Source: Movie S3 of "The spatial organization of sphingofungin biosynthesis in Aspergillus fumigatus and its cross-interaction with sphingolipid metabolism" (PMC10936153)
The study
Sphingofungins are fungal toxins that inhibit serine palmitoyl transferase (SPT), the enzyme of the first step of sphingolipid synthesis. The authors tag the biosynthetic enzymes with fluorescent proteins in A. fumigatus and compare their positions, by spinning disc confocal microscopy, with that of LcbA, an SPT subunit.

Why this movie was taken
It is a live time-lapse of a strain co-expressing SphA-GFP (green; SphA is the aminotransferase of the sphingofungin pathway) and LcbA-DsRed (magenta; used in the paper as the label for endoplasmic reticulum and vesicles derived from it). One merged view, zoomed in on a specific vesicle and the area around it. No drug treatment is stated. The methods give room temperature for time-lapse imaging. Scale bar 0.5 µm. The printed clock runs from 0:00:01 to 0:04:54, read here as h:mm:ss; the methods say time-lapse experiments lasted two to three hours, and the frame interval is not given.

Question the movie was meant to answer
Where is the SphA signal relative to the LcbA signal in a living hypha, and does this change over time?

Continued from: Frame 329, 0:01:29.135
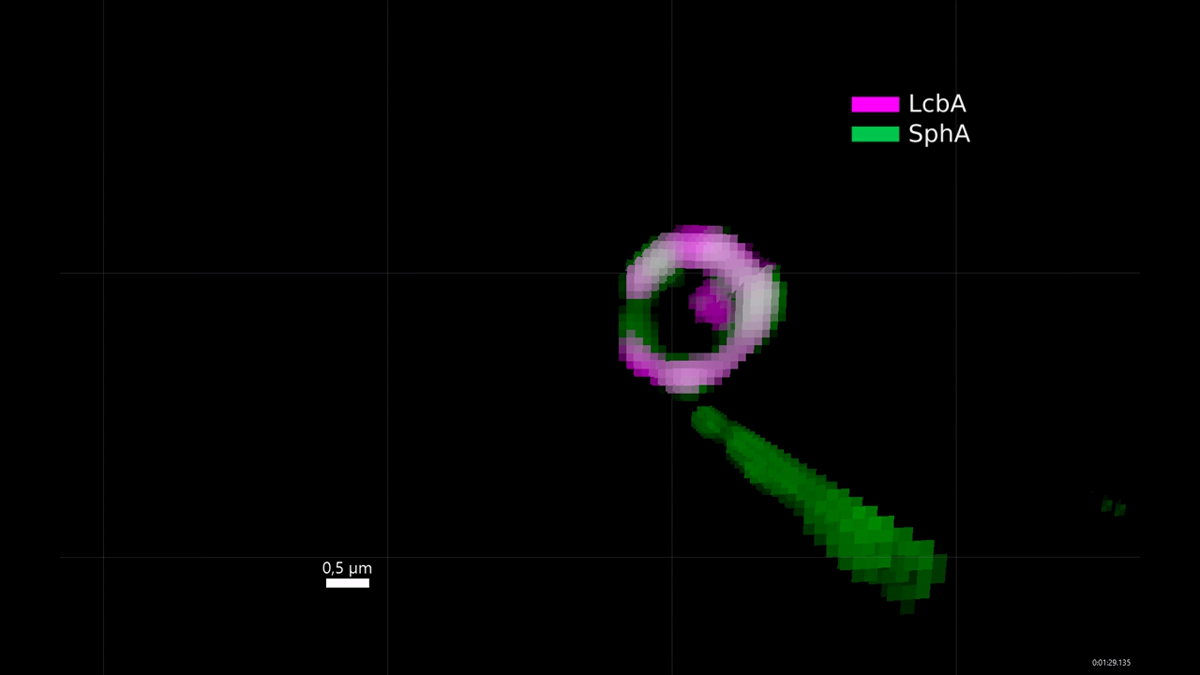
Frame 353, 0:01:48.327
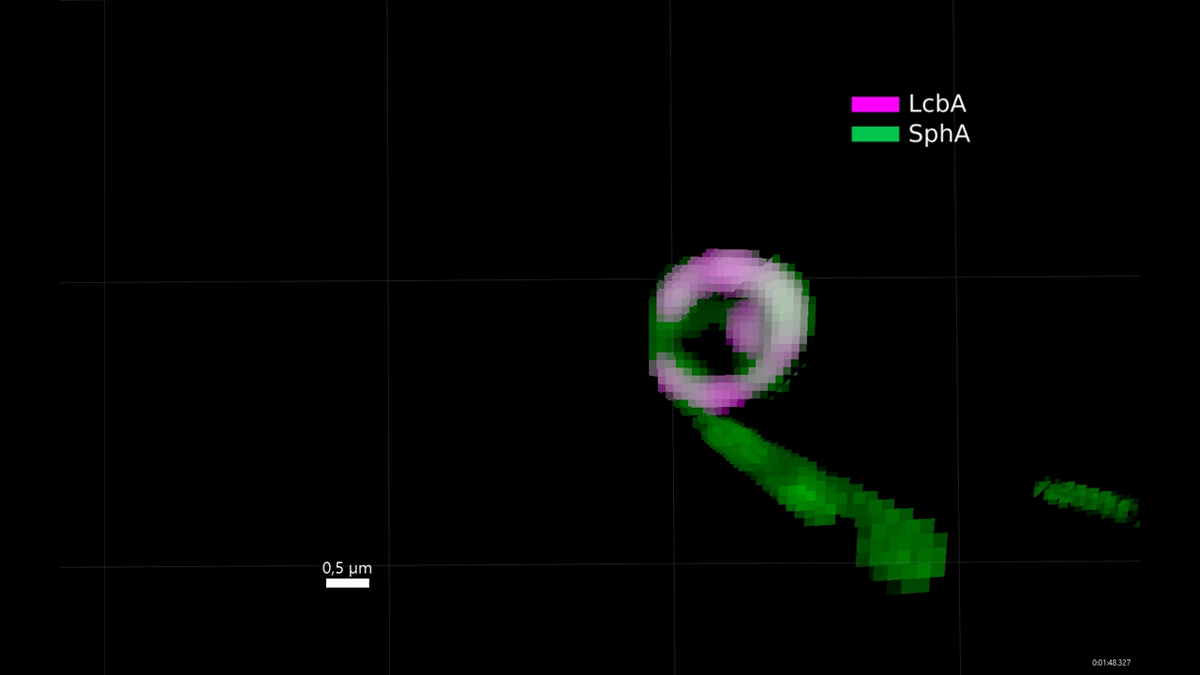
The LcbA-lined compartment shifts another 0.45 µm or so in 19 images, until its lower rim meets the near end of the SphA-channel strand on screen. The strand's tip barely moves. SphA ends continuous from rim to strand, but only in the latest frame, after several near-touches. The strand runs along the viewing direction like a fixed background column, and the rendered view is being tilted during this stretch, so the meeting is most simply an overlap in projection. It gives no evidence of a membrane contact, a tubule or fusion.

The inner LcbA patch, which I suggested might be an internal vesicle, now broadens along the rim, remains joined to it and overlaps more SphA. That favours a fold or curved membrane carrying both proteins. SphA in the LcbA-poor left sector drops out briefly but returns.

The distant SphA-channel specks fill in to a streak over 1 µm long, also without LcbA. It too lies along a line from the centre of the view, so it is probably a second fixed background spot rather than SphA accumulating.

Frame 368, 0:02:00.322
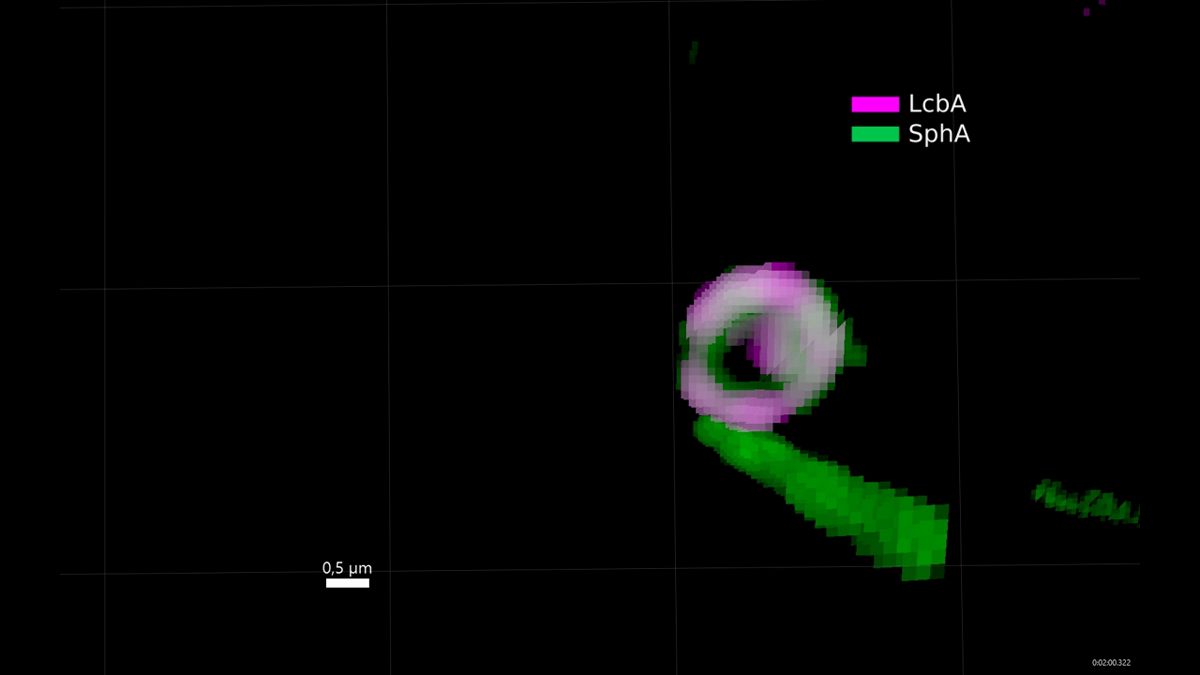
SphA and LcbA become more alike on the compartment. LcbA spreads into the long-lived LcbA-poor left sector, narrowing it to a faint gap by about 1:58, while SphA remains there. My "stable but uneven protein arrangement" was therefore stable only for a time. The inner patch also widens inward from the opposite rim, with SphA covering more of it. The outer diameter hardly changes, while the rendered view is still being tilted through the stack. A new angle on a curved membrane therefore probably explains much of both changes; lateral spread of LcbA is possible but is not shown.

The compartment shifts another 0.4 µm or so in 12 images, keeping the pace of the drift. Its rim separates briefly from the fixed SphA-channel strand on screen, then overlaps it again. The strand's tip stays nearly fixed as the compartment slides past, as expected for background that does not move with the hypha. The strand nearly breaks once, refills, and still shows no LcbA.

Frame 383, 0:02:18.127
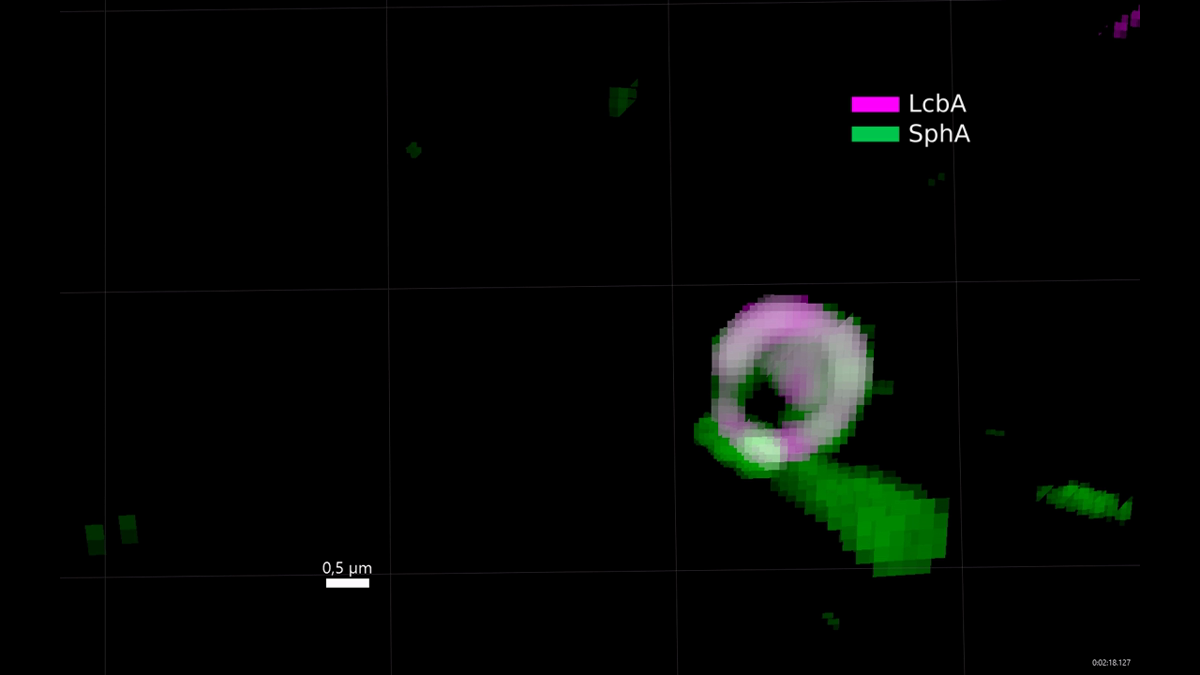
SphA-channel signal brightens sharply where the compartment's lower rim crosses the fixed strand, from about 2:06 and still there at 2:18. The bright focus exceeds both the rim and the strand beside it. As the compartment shifts about 0.5 µm, its rim crosses the strand, whose near tip stays put and now protrudes beyond the rim. The bright focus shifts less than the compartment and so stays close to the crossing. Summed signal from rim SphA and a background column overlapping in projection explains it most simply; it is not evidence of SphA clustering at a contact.

Elsewhere, SphA and LcbA share the rim and the broad inner patch. The gap within the ring nearly fills at times, then reopens, as curved membrane moving through focus would do. The left sector again shows weak LcbA, so its earlier filling was only partial.

A separate LcbA patch at the edge of view has no detectable SphA, so not every LcbA structure carries it. This patch moves roughly with the compartment, again pointing to drift of the whole hypha.

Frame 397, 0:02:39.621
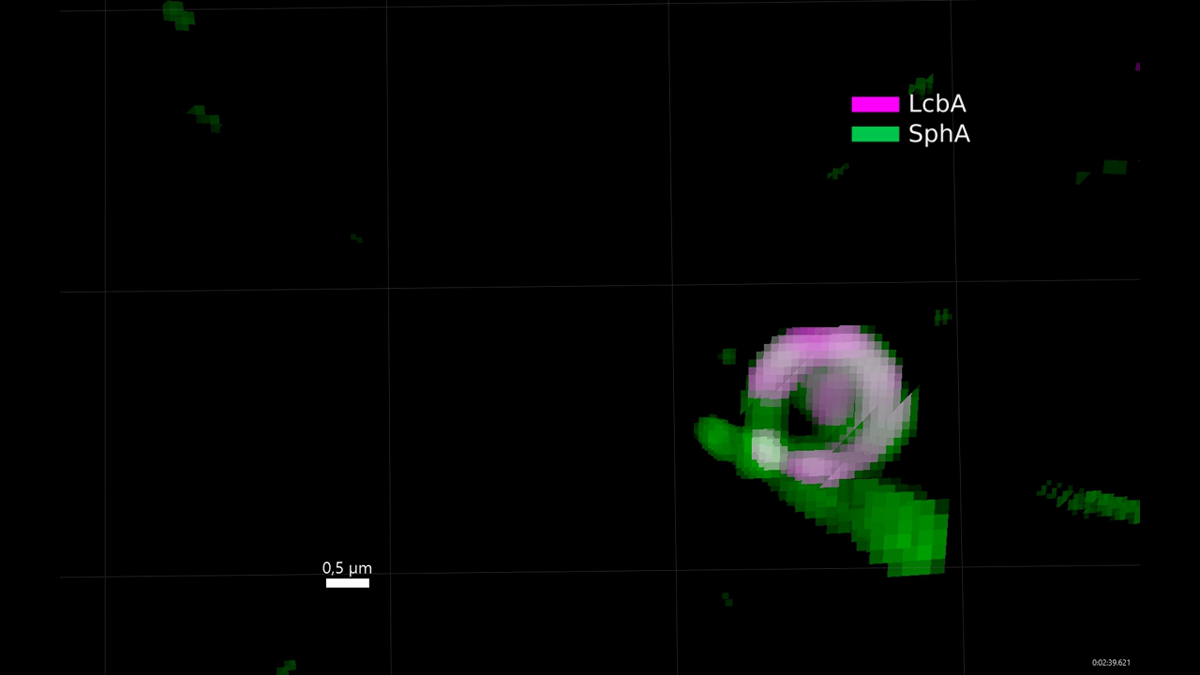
The hypha keeps drifting, and the compartment slides past the fixed SphA-channel strand, shifting about 0.5 µm in 21 images. The strand's near tip stays put and now protrudes farther beyond the rim. The bright SphA focus also stays nearly fixed, moving only about 0.1 µm, so it ends nearer the left side of the rim. This confirms overlap at the crossing over a SphA cluster carried by the compartment. The LcbA patch at the edge of view continues to move the same way until it leaves view, so the motion is shared. The strand still has no visible LcbA.

The LcbA-poor left sector loses most of its signal near 2:32, then regains mainly SphA, so both proteins persist on the compartment but still do not match everywhere. The inner LcbA patch becomes rounder and more central, with SphA between it and parts of the rim. That reopens the internal-vesicle idea I had set behind a fold, but the compartment's own curved membrane above or below focus could look the same.

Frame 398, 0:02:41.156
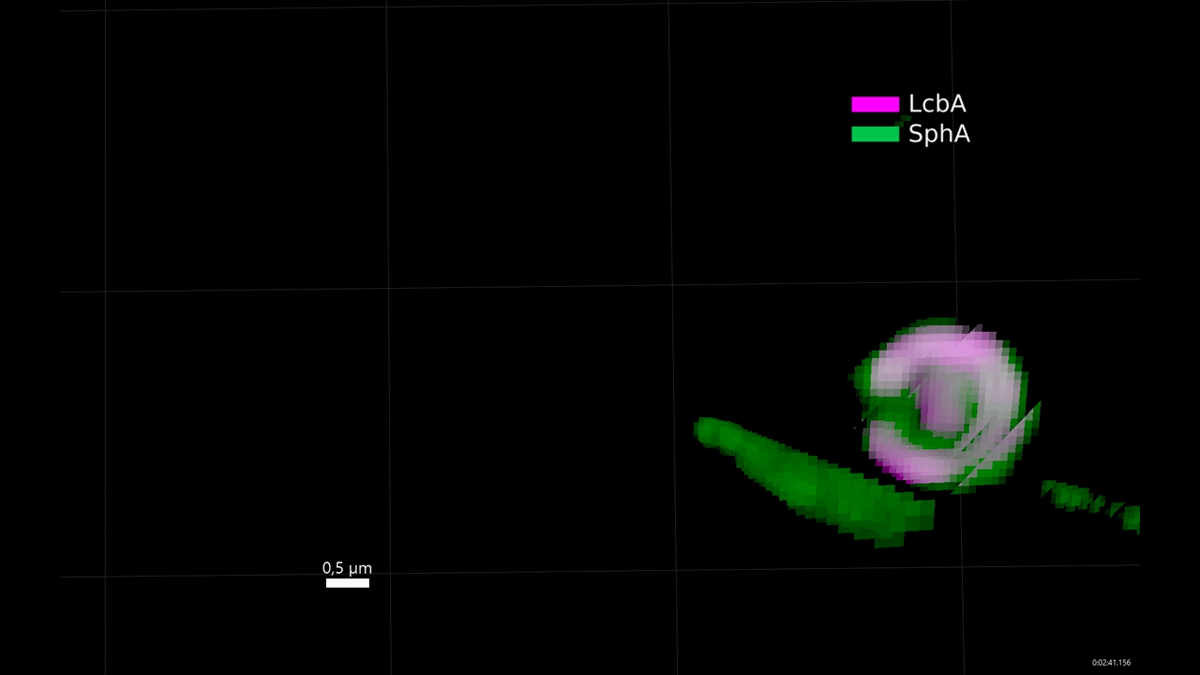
The LcbA-lined compartment makes a second sudden jump, about 1.4 µm within two images and in the same direction as its glide. Size and direction again match the whole-hypha jumps in the study's other movies, so displacement of the sample is the likeliest cause. The fixed SphA-channel strand cannot rule this out, because it does not move with the hypha, and the separate LcbA patch had already left view. A motor run or a surge of cytoplasm is possible but not needed.

The jump does settle the crossing: the compartment clears the strand, leaving a narrow dark gap. The bright SphA focus vanishes at the former crossing, and the compartment carries no equally bright focus away. It was overlap, not fusion or a joined tubule.

SphA and LcbA travel together, and the LcbA-poor, SphA-bearing sector keeps its orientation. The inner LcbA patch also keeps pace near the centre, so it is enclosed by or attached to the compartment; a fold and an internal vesicle both remain possible.

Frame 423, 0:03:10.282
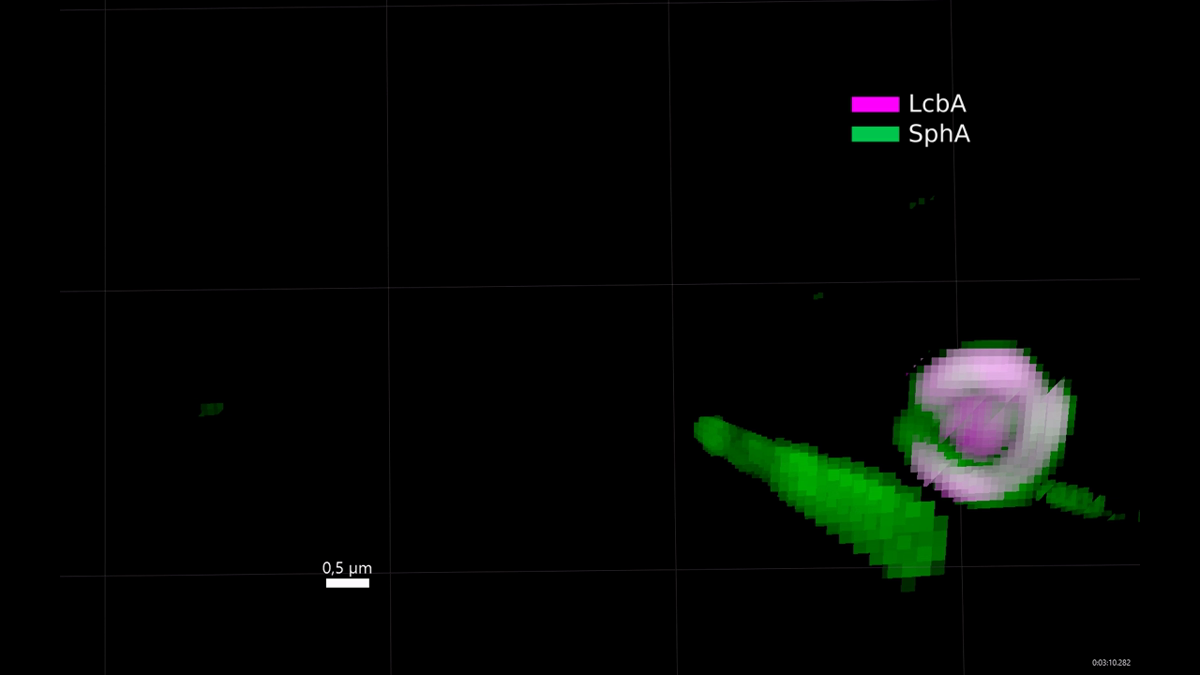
The LcbA-lined compartment returns to its slow glide after the jump, covering about 0.55 µm in 29 images without springing back. This repeats what followed the first jump, and fits steady sample drift broken by occasional displacements better than restrained cargo.

SphA and LcbA still share most of the rim, and the left sector remains poor in LcbA but positive for SphA. The inner LcbA patch becomes rounder and ends richer in LcbA than SphA, with SphA partly surrounding it. It still merges with the upper rim at times, so a fold, an internal vesicle and curved membrane near focus all remain possible.

The first SphA-channel strand brightens unevenly toward its far end, and from about 3:06 the compartment's rim meets the second streak on screen. Both behave as fixed background, so these meetings are projections and do not test membrane exchange.

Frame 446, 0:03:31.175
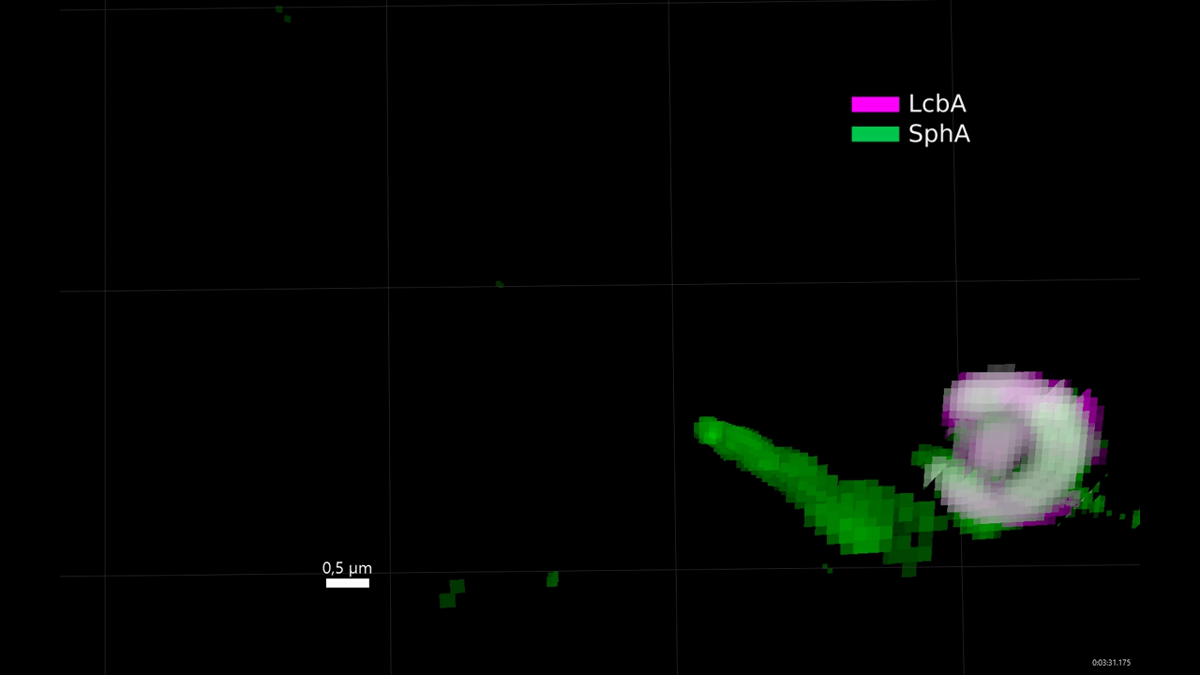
SphA becomes more prominent relative to LcbA on the shared compartment, especially along its leading side, where overlap is strongest after about 3:27. At the outer edge the order reverses: SphA first extends slightly beyond LcbA, then a thin LcbA fringe remains outside SphA. The compartment shifts only about 0.4 µm in these 21 images, so sequential exposure can hardly explain that fringe. Tilt, different display thresholds or DsRed bleaching are likelier than sorting; SphA recruitment remains possible.

The inner patch alternates between LcbA-rich and mixed, ending mixed. The LcbA richness I noted was therefore a passing state, and a fold, an internal vesicle and curved membrane all remain possible. The LcbA-poor left sector narrows but keeps SphA.

The first strand's tip stays fixed. LcbA-channel signal reaches detection along its axis, first as specks near 3:17, then as a line at 3:23–3:24, before dwindling by 3:31. It comes when the SphA channel there is bright. In the study's other movies, spots fixed to the camera appear in both channels, so this fits background crossing the display floor better than LcbA entering a membrane.

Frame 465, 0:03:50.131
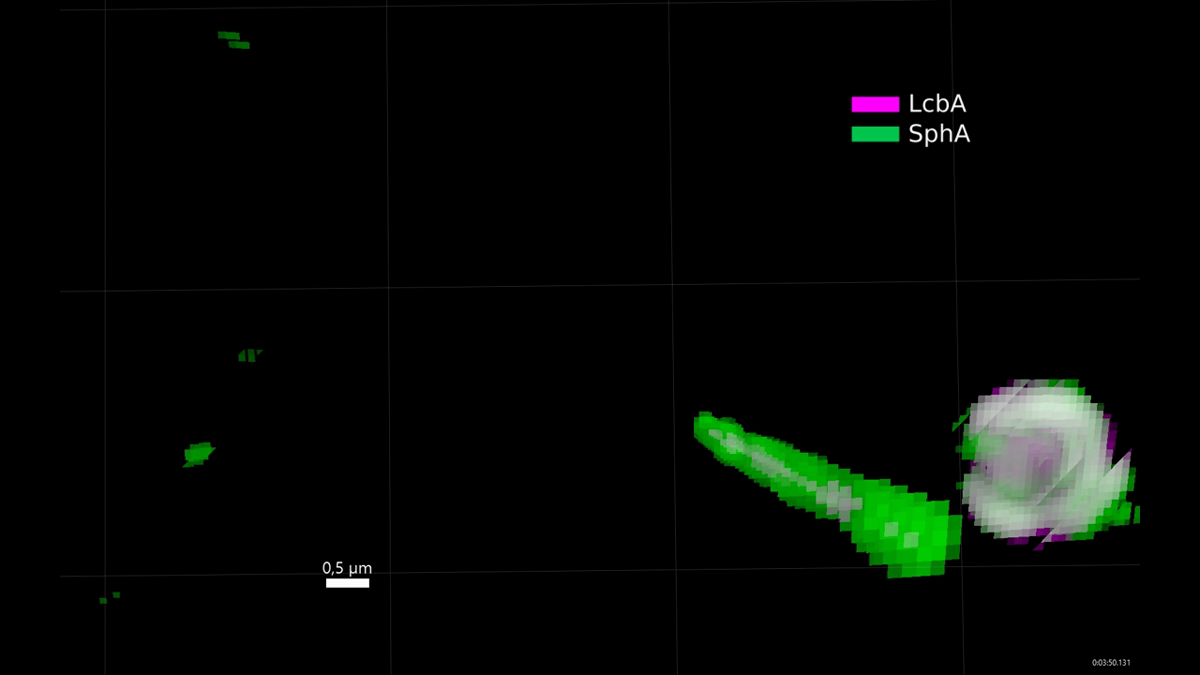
LcbA-channel signal returns along the fixed strand, from about 3:34 to 3:50, dropping to specks at times, widest near 3:44 and then partly broken. It follows the strand's brightest SphA-channel signal, and both rise together. The strand does not move with the hypha and lies like a column through the stack, so background present in both channels is the simplest reading; ER-derived membrane with little LcbA is not supported. The signal starts well away from the compartment and includes the fixed far tip, which argues against LcbA spreading from one to the other.

The compartment shifts about 0.4 µm in 19 images, much the same pace as before, its rim beside the strand's widened end without visible merging. SphA and LcbA still share the rim. The LcbA-poor left sector narrows and the interior nearly fills with mixed signal, probably curved membrane in the section made more visible by the strong display. The outer LcbA fringe shifts around and SphA reappears beyond it, weakening any case for sorting.

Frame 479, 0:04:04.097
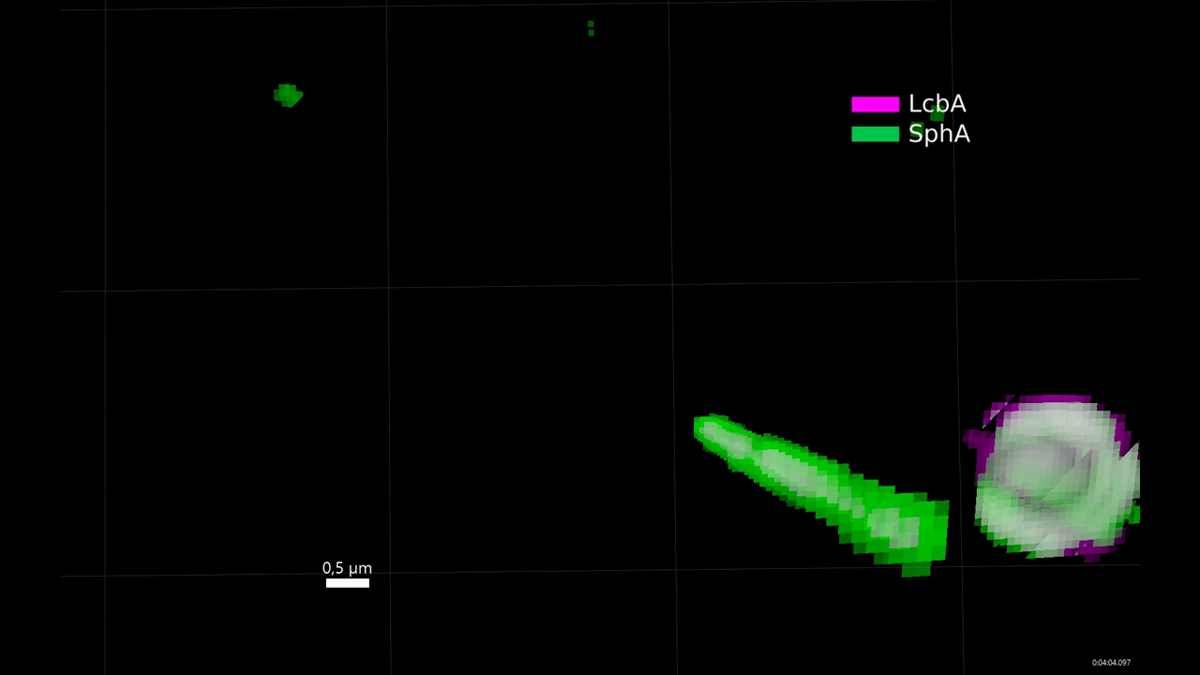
The fixed strand now carries LcbA-channel signal along nearly its whole length. The axial overlap thins around 3:53, broadens into a continuous core by about 3:57, and has narrowed somewhat by 4:04 without disappearing. The SphA-channel signal in the strand is also near its brightest here, and stray specks are scattered across the empty field, so faint signal is being lifted above the display floor. Fixed background in both channels explains the core without any LcbA-bearing membrane, and nothing suggests transfer from the compartment, which is separated from the strand by a dark gap of about 0.3 µm.

The compartment creeps only about 0.2 µm in 14 images and is now cut by the edge of the imaged block. SphA and LcbA cover most of it, including its interior. The formerly LcbA-poor left sector reopens briefly near 4:02, then closes, and its upper part ends with LcbA beyond SphA. Such rapid reversal fits tilt or membrane passing through focus better than lasting sorting.

